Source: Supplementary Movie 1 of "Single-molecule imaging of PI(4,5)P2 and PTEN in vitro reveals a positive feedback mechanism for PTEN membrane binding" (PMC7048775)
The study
The authors build a cell-free assay with artificial planar lipid bilayers of controlled composition on coated glass, image single molecules by TIRF microscopy, and test how the lipid PI(4,5)P2 affects membrane binding of the phosphatase PTEN. They also image PTEN in living Dictyostelium cells.

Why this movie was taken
It is part of the basic check of the bilayers themselves, with no cells. Bilayers of DOPC and PI(4,5)P2 contain a trace (450 ppb in the text) of TopFluor-PI(4,5)P2, a fluorescent analogue with its dye on the fatty acid part. White spots on grey are single TopFluor-PI(4,5)P2 molecules; unlabelled lipids are not visible. Three panels, labelled in the frames: 1 mol% (left), 10 mol% (centre) and 20 mol% (right) PI(4,5)P2. Images are 16.5 ms apart for 5 s (300 frames), with a clock in each panel, at about 21 °C. Scale bar 10 µm.

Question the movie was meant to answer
How do single PI(4,5)P2 molecules behave in the bilayer, and does this differ with PI(4,5)P2 density?

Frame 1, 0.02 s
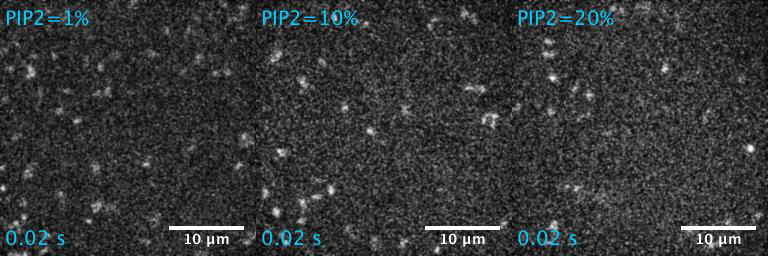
The system is a cell-free fluid membrane: two leaflets of DOPC, a neutral lipid with unsaturated, loosely packed chains, mixed with PI(4,5)P2, whose inositol headgroup carries several negative charges. In cells this lipid lies mainly in the inner leaflet of the plasma membrane, where proteins such as PTEN bind it. In fluid bilayers generally, each lipid swaps places with its neighbours by thermal motion and diffuses at roughly a few µm²/s. Like-charged headgroups should repel, but in other work multivalent cations or hydrogen bonding can draw PI(4,5)P2 into clusters. The comparison of 1, 10 and 20 mol% asks whether crowding slows, traps or clusters the lipid, which would complicate later PTEN binding measurements. TopFluor sits on the acyl chain, leaving the headgroup free.

At this first instant, single tracers lie scattered in all three bilayers, with no large bright patches. That argues against gross aggregation of the tracer, though small clusters of unlabelled lipid would go unseen. Some molecules in the 10% bilayer appear elongated, probably because they moved during the exposure, although close neighbours could look similar. Fewer spots stand out at 20%, but tracer number does not measure total PI(4,5)P2. Mobility cannot be judged from one frame.

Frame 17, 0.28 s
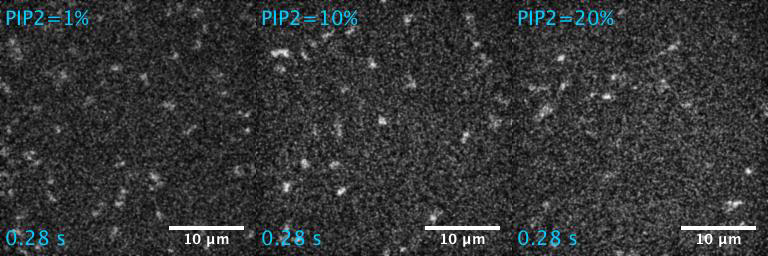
The PI(4,5)P2 molecules are wandering fast through a fluid bilayer, probably as single lipids driven by thermal collisions with their neighbours. Tracers that can be followed shift by typically 0.7 µm per image in varied directions, so membrane flow or stage drift is unlikely. Their paths give an apparent diffusion coefficient of about 10 to 13 µm²/s at all three densities, probably an underestimate because fast, blurred lipids are missed. Values of about 3 µm²/s on mica and 7 to 8 µm²/s for cushioned or free DOPC are reported elsewhere (PMC5449062), so the coated glass probably holds this membrane back little. Such speed also smears molecules within one exposure, which supports the motion reading of the elongated spots.

In the 10% bilayer, two tracers draw together near 0.23 s, then separate by 0.28 s. If their identities hold, this was a chance encounter without lasting binding.

One exception lies in the 20% bilayer: a dim, compact spot stays within about 0.1 to 0.2 µm of one place from about 0.15 s while other lipids move past it. It may be a lipid or free dye stuck to the support; elsewhere a small fraction of labelled lipids adsorbs transiently to the substrate (PMC12087848). One fixed molecule is no sign that crowded headgroups trap the rest.

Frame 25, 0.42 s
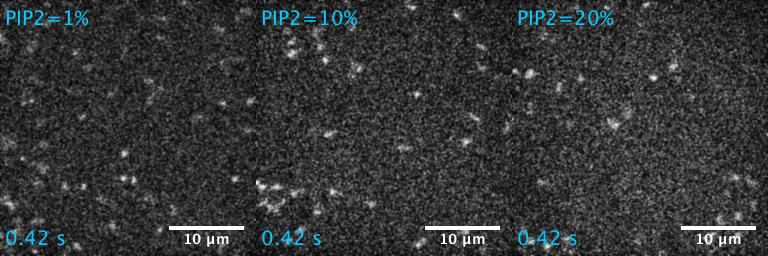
Most PI(4,5)P2 molecules keep diffusing freely, and one tracer in the 10% bilayer, if its identity holds, shows how irregular the walk is. From 0.30 to 0.42 s it makes uneven, reversing steps and ends only about 1 µm from its start, appearing compact, then blurred, then elongated. Free diffusion near 13 µm²/s predicts a net shift of about 2.5 µm, but roughly one lipid in seven should end within 1 µm by chance, so lingering need not mean trapping. The changing shape fits one lipid covering varying ground per exposure, although focus, noise or a passing neighbour could contribute.

Several tracers gather near one border of the 10% field by 0.42 s. They still appear largely as separate spots, and some have probably wandered in from outside the view. Chance crowding is the simpler reading, but attraction between lipids would be supported if the group persisted or moved together.

At 20%, the dim fixed spot can still be made out at about 0.38 s and is then lost, by release, bleaching or merging into noise. The other tracers at 1% and 20% keep changing position, so arrest at high density is the exception.

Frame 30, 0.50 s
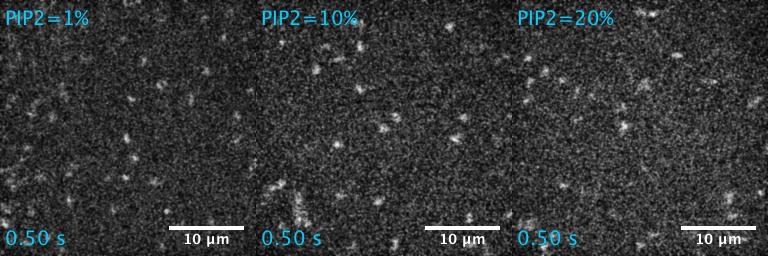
The group of tracers near the border of the 10% bilayer comes apart, which weakens the idea that attraction held it together. Its members regroup from image to image, and by 0.50 s they form a loose pair and a separate streak. That streak spans about 4 µm, too long for one lipid that typically shifts about 1 µm per exposure, so it probably holds several molecules crossing close together. Weak, brief attraction remains possible, but a stable PI(4,5)P2 cluster should have moved as a unit.

Nearby, two lipids wander only about 1 µm overall, while two others, if correctly followed, travel roughly 2 to 4 µm in about 80 ms, partly in the same direction. Diffusion near 13 µm²/s gives about 2 µm in that time, so the shorter of these paths is ordinary and the longer one is rare but possible, or a mistaken identity; no local flow is needed. At 20%, a central tracer shifts by roughly 1 to 2 µm, so high density still allows diffusion.

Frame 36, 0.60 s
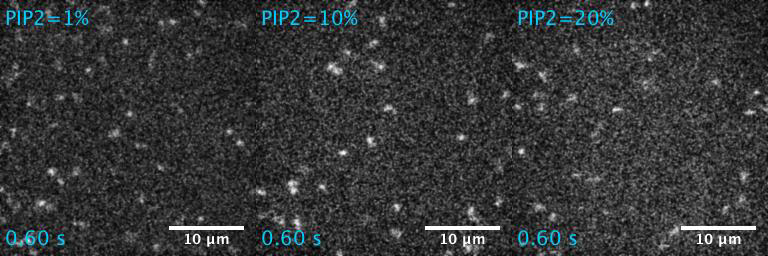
The PI(4,5)P2 molecules in the 10% bilayer meet and part again, as expected for lipids diffusing independently with little lasting attraction. Two or more tracers draw together by 0.55 s, overlap as a diffuse patch, then spread until tracers probably from that patch lie about 6 µm apart at 0.60 s. One of them appears to come up beside a previously isolated lipid, and this pair stays close for the last two images, too briefly to separate binding from chance.

Below them, one lipid lingers, ending only about 1.3 µm from its start, while its neighbour travels about 3 µm and then partly turns back. Such different walks within a few micrometres argue against a shared local flow here.

At 20%, a central tracer barely shifts for about 30 ms and then, if a nearby molecule has not been mistaken for it, moves roughly 2 µm. Random walks include such pauses, so this gives no good evidence of trapping at high density.

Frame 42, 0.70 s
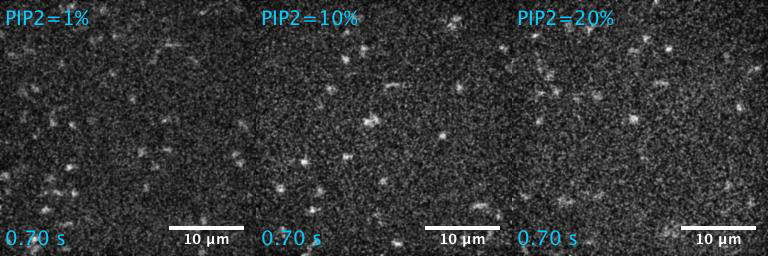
The close pair of PI(4,5)P2 molecules from the last interval comes apart in the 10% bilayer, so that meeting was probably chance or very weak attraction. The two lipids stay within about 2 µm of each other for roughly 50 ms, then part steadily to about 5 µm by 0.70 s; bound partners should have moved as a unit. Nearby, another pair, if correctly followed, draws together by 0.70 s, too late to judge whether it lasts.

Between these pairs, two lipids end less than 1 µm from their starts, whereas the separating ones travel roughly 2 and 3 µm. Diffusion near 13 µm²/s predicts about 2.3 µm in 0.1 s with a wide spread, so one membrane gives both the short and the long walks without needing two kinds of lipid.

At 20%, a central tracer stays within about 1 µm for some 65 ms while another appears as a streak, so that lingering probably reflects a random walk rather than bilayer-wide arrest, though brief local trapping remains possible.

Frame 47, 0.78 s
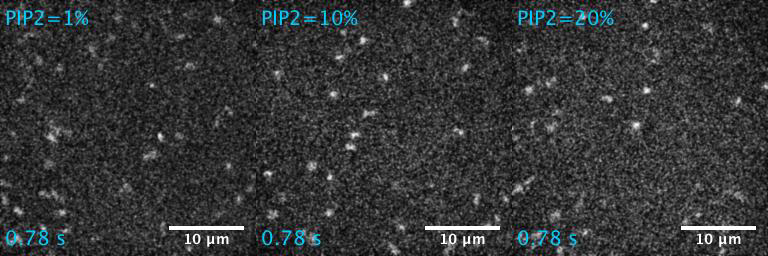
The PI(4,5)P2 molecules that drew together in the 10% bilayer at 0.70 s part again, another encounter without lasting binding. They stay about 2 µm apart for some 50 ms, then spread to more than 3 µm as one comes within 2 µm of a third lipid that is barely moving. That new closeness is too brief to call attraction.

Below them, a lipid dims into a smear at 0.75 s and is compact again, about 2 µm away from its 0.73 s position, at 0.77 s. Its light was probably spread along a fast path during the exposure rather than lost to bleaching. A neighbour also makes a step of about 2 µm between two images. Lipids followed in this interval average about 13 µm²/s at each density, or near 1 µm per image, so a 2 µm step is long but expected now and then among so many molecules.

At 20%, the same central tracer still lingers, moving little over 1 µm since 0.63 s while others rearrange; it is a slow walk, not general arrest.

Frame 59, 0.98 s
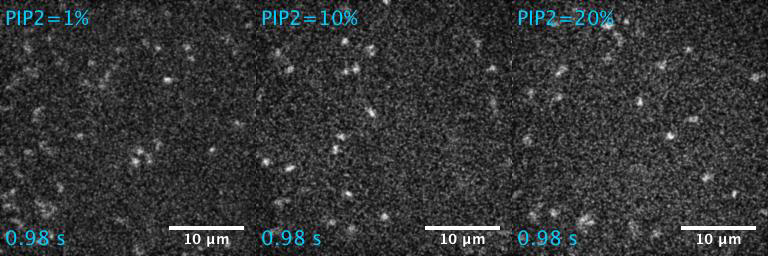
PI(4,5)P2 lipids that meet and part can soon meet again, as expected for two-dimensional diffusion. In the 10% bilayer, probably the same two tracers start just under 2 µm apart, merge into one elongated spot at 0.85 s, separate to about 3 µm, overlap as one brighter spot at 0.95 s, and are nearly 2 µm apart again by 0.98 s. Overlap in the image does not prove molecular contact, and the repeated splitting argues against stable binding. Weak attraction, or a third lipid replacing one partner, remains possible.

Nearby, one lipid stays within about 1.5 µm throughout, a slow walk when tracers at every density average 11 to 15 µm²/s in this interval. Random walks vary widely over so few steps, so one slow path does not show a second kind of lipid.

At 20%, the lingering central tracer moves off in small steps that can be followed from image to image, ending nearly 5 µm away, so it was not trapped. Another central tracer later moves partly the same way, but others do not, giving no sign of bilayer-wide flow.

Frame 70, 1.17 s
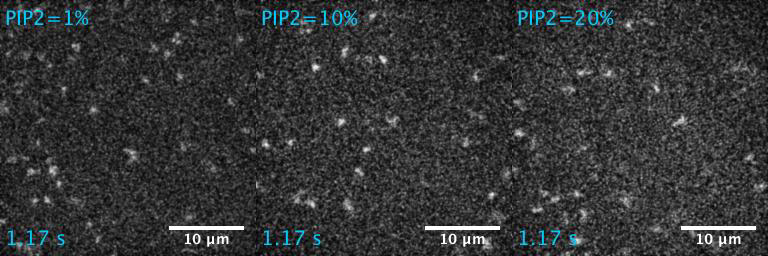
PI(4,5)P2 lipids keep both meeting and parting in the 10% bilayer and lingering at the other densities, as expected for diffusion without lasting binding. Two tracers near its border, if correctly followed, start more than 3 µm apart, overlap as one elongated spot at 1.10 s, then separate to just under 2 µm and about 3 µm by 1.17 s. A second close pair holds at about 2 µm until 1.02 s, then loosens.

Above them, a streak over 3 µm long appears beside a bright spot at 1.10 s and again at 1.13 s. It probably combines several nearby lipids, though one unusually mobile lipid, perhaps in the leaflet less coupled to the glass, remains possible.

At 20%, a central tracer barely shifts for about 65 ms, then ends roughly 2 µm from its start, within the earlier range. At 1%, a tracer also stays within about 1 µm from 1.08 s, so such pauses need not reflect crowding by PI(4,5)P2.

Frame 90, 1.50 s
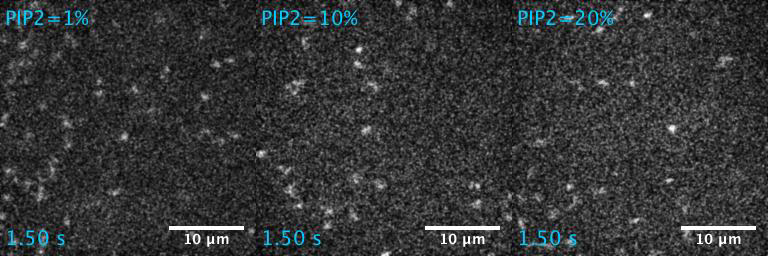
Slow wandering stands out within bilayers where most PI(4,5)P2 lipids keep diffusing, and it appears at every density. At 20%, one bright central tracer stays within just over 1 µm of its mean position from 1.28 to 1.50 s while its neighbours rearrange. Free diffusion near 13 µm²/s predicts a net shift of more than 3 µm in that time, so this walk is among the slowest one or two in a hundred. Yet the tracer keeps taking ordinary steps of several tenths of a micrometre, unlike the fixed spot near the start, which barely moved at all. With so many paths on view a few this tight are expected by chance, so a brief hold by a defect or the glass is possible but not needed.

Tracers near the middle of the 1% and 10% bilayers, if correctly followed, also stay within about 2 µm over the same period. Slow walks are therefore not special to high PI(4,5)P2 density.

At 10%, faint smears a few µm across at 1.33 and 1.38 s contrast with compact spots, probably fast lipids or several close together. No stable cluster forms.

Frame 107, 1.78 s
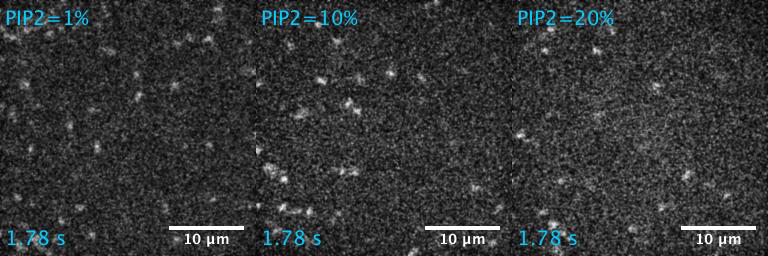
The slow PI(4,5)P2 lipid at 20% walks away, as a freely diffusing molecule should. The bright tracer that had lingered since 1.28 s moves more than 3 µm between 1.50 and 1.60 s, then shifts only about 1.6 µm until 1.68 s. Between 1.68 and 1.78 s it can be followed through every image as it travels about 5 µm away, in steps of roughly 0.5 to 1.4 µm. That run is at the fast end for about 13 µm²/s but has no single implausible jump. One walk therefore contains slow and fast stretches, and no hold is needed to explain the slow one.

At 10%, several lipids near the border overlap as a bright patch about 3 µm long at 1.65 s, but separate spots nearly 4 µm apart lie there by 1.68 s, again arguing against a stable cluster. Farther in, a pair stays 1.5 to 2 µm apart from 1.68 to 1.78 s while shifting together by more than 2 µm. Direct lipid contact acts over nanometres, so binding cannot explain that spacing; chance is enough at this mobility. The 1% tracers also keep rearranging.

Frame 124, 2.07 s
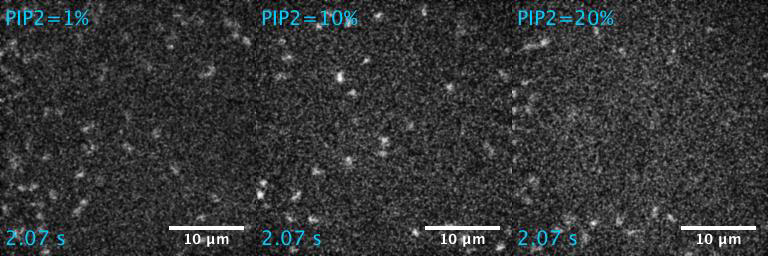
PI(4,5)P2 lipids keep mixing by diffusion, and groups in the 10% bilayer still do not hold together. A pair just below mid-field, if correctly followed, widens from about 1.6 µm apart at 1.78 s to roughly 2 to 3 µm by 1.92 s. Near the border, several tracers remain neighbours throughout but keep changing arrangement: they form a loose row of separate spots at 2.02 s, and only two close ones with a third several micrometres away by 2.07 s. A bound cluster should keep its shape, so lipids wandering in and out of a region that happens to be well populated is the simpler explanation.

At 20%, a tracer left of centre stays within about 2 µm from 1.83 to 2.02 s, an ordinary walk for about 13 µm²/s. By 2.07 s the middle of that bilayer has almost no bright tracers, while several lie near its edges. Departure, bleaching or motion blur could empty it; so few tracers give no good evidence that crowded PI(4,5)P2 excludes them.

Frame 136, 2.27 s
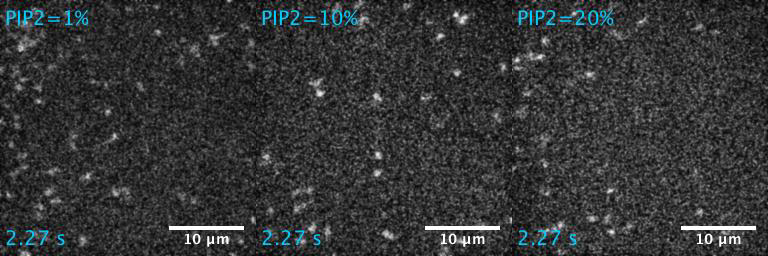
PI(4,5)P2 lipids in the 10% bilayer go through another full meeting and parting. Near the lower border, two tracers, if correctly followed, sit about 1.2 µm apart at 2.17 s and overlap as one bright spot at 2.20 s. By 2.23 s only spots roughly 3 µm apart lie there, so the overlap brought no lasting binding. Near mid-field, another two close from nearly 4 µm to under 2 µm by 2.23 s, then loosen slightly, again as chance encounters would.

At 20%, the middle of the bilayer stays almost empty for the whole interval while tracers keep shifting near two borders, so momentary motion blur alone no longer explains the gap. Diffusion near 13 µm²/s carries a lipid only about 3 µm in 0.2 s, so lipids at the borders cannot yet have refilled a region more than 10 µm wide. Bleaching by stronger light mid-field, with fresh lipids entering from outside, is a plausible cause: background is somewhat brighter there, and the interior is also thinner than the surround at 1% and 10%. Chance sparsity could add to it.

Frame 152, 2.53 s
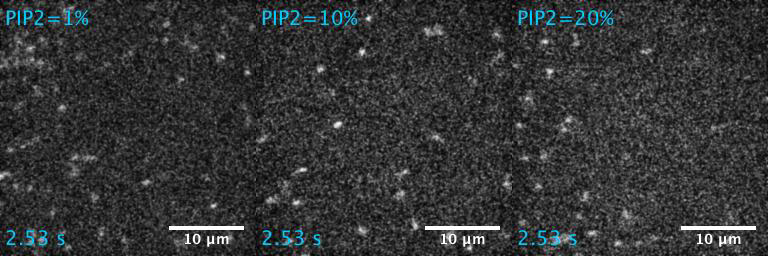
PI(4,5)P2 lipids in the 20% bilayer now gather into the tightest group seen there so far, and it does not hold. Several tracers near one border start as a loose row at 2.27 s and crowd into a bright patch about 2 to 3 µm across at 2.35 s. By 2.40 s separate spots are spread over more than 3 µm, and by 2.53 s the nearest survivors, if correctly followed, sit about 4 µm apart. Lipids joined in a lasting cluster should have stayed together, so chance crowding by diffusion is the simpler reading even at the density where attraction seemed likeliest. Weak or very brief attraction, or clusters of unlabelled lipid, cannot be excluded.

The sparse side of the 20% bilayer now shows a few tracers. One probably stays within about 2 µm from 2.40 to 2.53 s, ordinary diffusion. The 1% bilayer is also thinner toward the same side, which favours uneven illumination or bleaching over exclusion by crowded PI(4,5)P2.

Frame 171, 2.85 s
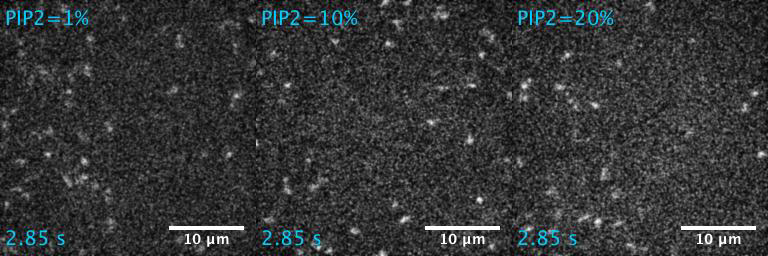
PI(4,5)P2 lipids keep crowding and dispersing in the 20% bilayer, so the well-populated border holds changing neighbours rather than a cluster. A bright patch about 2 µm across at 2.58 s gives way to fainter, scattered spots by 2.63 s. Another forms nearby at 2.68 s, then separate spots spread over several micrometres by 2.75 to 2.85 s. At 1%, where attraction between these lipids is least likely, a loose group also gathers by 2.85 s, so such groupings need not reflect high density.

At 10%, two tracers near one border, if correctly followed, stay within about 1 to 3 µm of each other from 2.63 to 2.80 s while shifting together by some 3 µm, then lie about 4 µm apart at 2.85 s. Their changing spacing argues against binding; chance, exchange of partners or a small local flow could explain the shared shift.

Much of the 20% bilayer's interior stays sparse, with tracers reappearing mainly near its far edge, still compatible with bleaching and slow refilling from outside.

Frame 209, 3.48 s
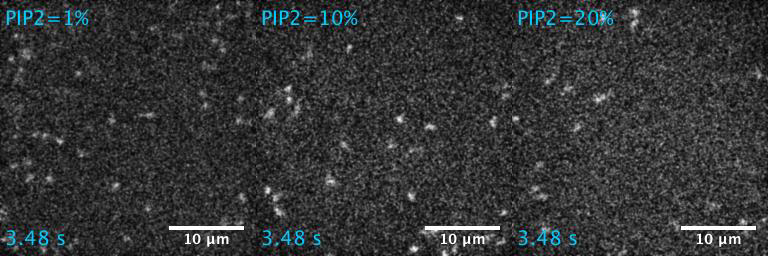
The crowded border of the 20% bilayer empties, as expected if PI(4,5)P2 lipids only pass through it. Several tracers still line that border at 2.95 s, but few remain at 3.07 s and almost none at 3.38 s. Diffusion out of view and bleaching could both contribute, and a large stable cluster should have persisted.

At 10%, a bright pair about 2 µm apart near one border at 2.95 s is gone by 3.07 s, yet a row of three spots lies there by 3.48 s, probably made of newcomers. Farther in, two lipids, if correctly followed, shift only about 1 µm between 3.38 and 3.48 s, within ordinary diffusion.

At 20%, a double spot at 3.38 s and an elongated one at 3.48 s lie in nearly the same place, so two lipids may have lingered together, or others replaced them.

The far side of the 20% bilayer stays sparse, whereas the 1% bilayer shows several tracers on that side, so uneven light alone does not set the pattern. Background at 20% has not risen since the same interior showed three or four tracers per image around 1 s, so hidden dim lipids do not explain the loss. Fewer lipids are really visible there, from bleaching, chance or both.

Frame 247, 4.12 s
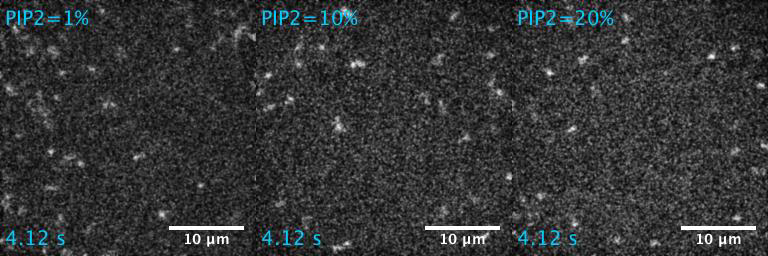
PI(4,5)P2 lipids re-enter the sparse side of the 20% bilayer, as expected if free diffusion supplies molecules from outside the view. Tracers appear near that far border from about 3.6 s, a bright one stands there at 3.70 s, and three lie in a loose row by 4.02 s. If correctly followed, these three shift by roughly 0.6 to 2.5 µm by 4.12 s and spread apart, ordinary for about 13 µm²/s and unlike a bound cluster. More tracers also lie farther along that border by then, so no fixed barrier excludes them, although the middle is still thin; bleaching there remains a guess.

At 10%, a row of spots about 5 µm long at 3.58 s has broken up by 3.70 s. A lipid seen as a compact spot at 4.02 s sits almost where a patch about 2 µm long appears at 4.12 s. Another lipid probably came close, but replacement or motion blur could also explain it. The 1% tracers also gather and scatter, so grouping still does not follow density.

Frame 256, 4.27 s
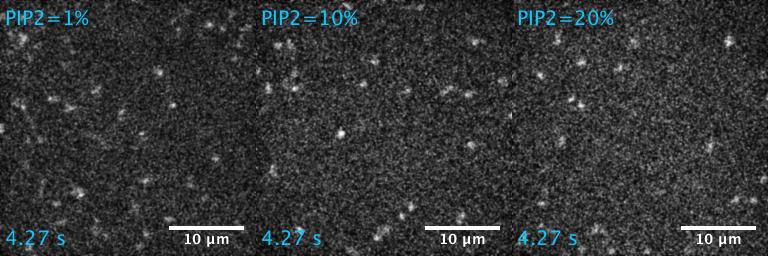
Two labelled molecules now stop dead while the PI(4,5)P2 lipids around them keep diffusing, one in the 10% bilayer and one in the 1% bilayer. At 10%, a small sharp spot appears beside the scale bar at 4.18 s, where no tracer lay within about 4 µm just before, and stays within about 0.1 µm. At 1%, another brightens near mid-field at about 4.25 s and does not move. Free lipids shift about 1 µm per image, so these are immobile, probably a lipid or dye stuck to the support; sudden appearance suggests arrival from solution or a dye turning on. Neither case is at the highest density.

Elsewhere at 10%, close neighbours separate again. A bright double spot, probably two lipids, stays in nearly the same place from 4.12 to 4.17 s, becomes a diffuse patch at 4.18 s, then gives way to two spots about 3 µm apart by 4.27 s. Below them, an isolated lipid, if correctly followed, drifts about 3 µm by 4.25 s, then steps back roughly 2 µm, as a random walk rather than steady flow would.

At 20%, two tracers close from nearly 4 µm at 4.22 s to one bright spot at 4.27 s, too late to tell binding from overlap.

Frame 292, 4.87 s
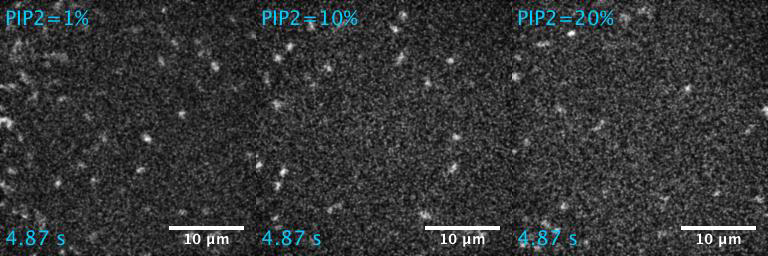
The two immobile molecules stay put while PI(4,5)P2 lipids walk past them. At 10%, a diffusing lipid meets the fixed spot, merges with it at about 4.32 to 4.35 s, separates, comes close again near 4.48 s and leaves, so the fixed site does not capture its visitor. The fixed spot vanishes between 4.55 and 4.57 s, as single-step bleaching or release would. At 1%, the other spot remains through 4.87 s, more than 0.6 s; lipids overlap it at about 4.70 to 4.77 s and move on. Transient adsorption of a few labelled lipids to the support is known elsewhere (PMC12087848) and probably explains both.

Groups also crowd and disperse around it in the 1% bilayer: a loose arc about 4 µm long at 4.57 s, others in line over 4 to 5 µm at 4.77 s, mostly separate spots by 4.87 s. Passing groups therefore need no high PI(4,5)P2 density.

At 10%, an isolated bright tracer blurs at 4.37 s, is compact again within about 1 µm of its start at 4.47 s, and is gone by 4.57 s, probably a slow stretch of a random walk ended by bleaching.

At 20%, a close pair becomes one patch at 4.37 s, and that area is empty by 4.57 s. The interior remains thin, but tracers persist at all densities.

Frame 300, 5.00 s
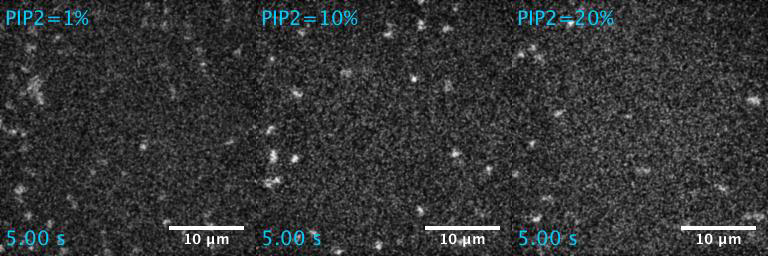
PI(4,5)P2 lipids are still diffusing at all three densities when the recording ends. At 20%, an interior tracer, if correctly followed, barely moves between 4.87 and 4.88 s, then travels about 2.5 µm by 4.93 s, fading as it goes. Diffusion near 13 µm²/s makes that unremarkable, so nothing here shows arrest in the most charged bilayer. At 1%, the immobile spot that had lasted about 0.7 s is lost by 4.97 s, through bleaching or release.

At 10%, two tracers stay nearly 6 µm apart until 4.93 s and close to about 3 µm by 4.98 s; at 5.00 s only one elongated spot lies there, from overlap or the loss of one. Near the border, a group keeps a similar layout over the last two images, too briefly to suggest binding. The 1% bilayer also holds a changing bright patch from 4.95 s.

Across 5 s, no lasting cluster appears, and one clearly immobile molecule was seen at each density. Tracks of several hundred lipids give apparent diffusion coefficients of about 13.5, 14.4 and 13.5 µm²/s at 1, 10 and 20%, the same within about 10%, so crowded PI(4,5)P2 does not measurably slow its own diffusion here.

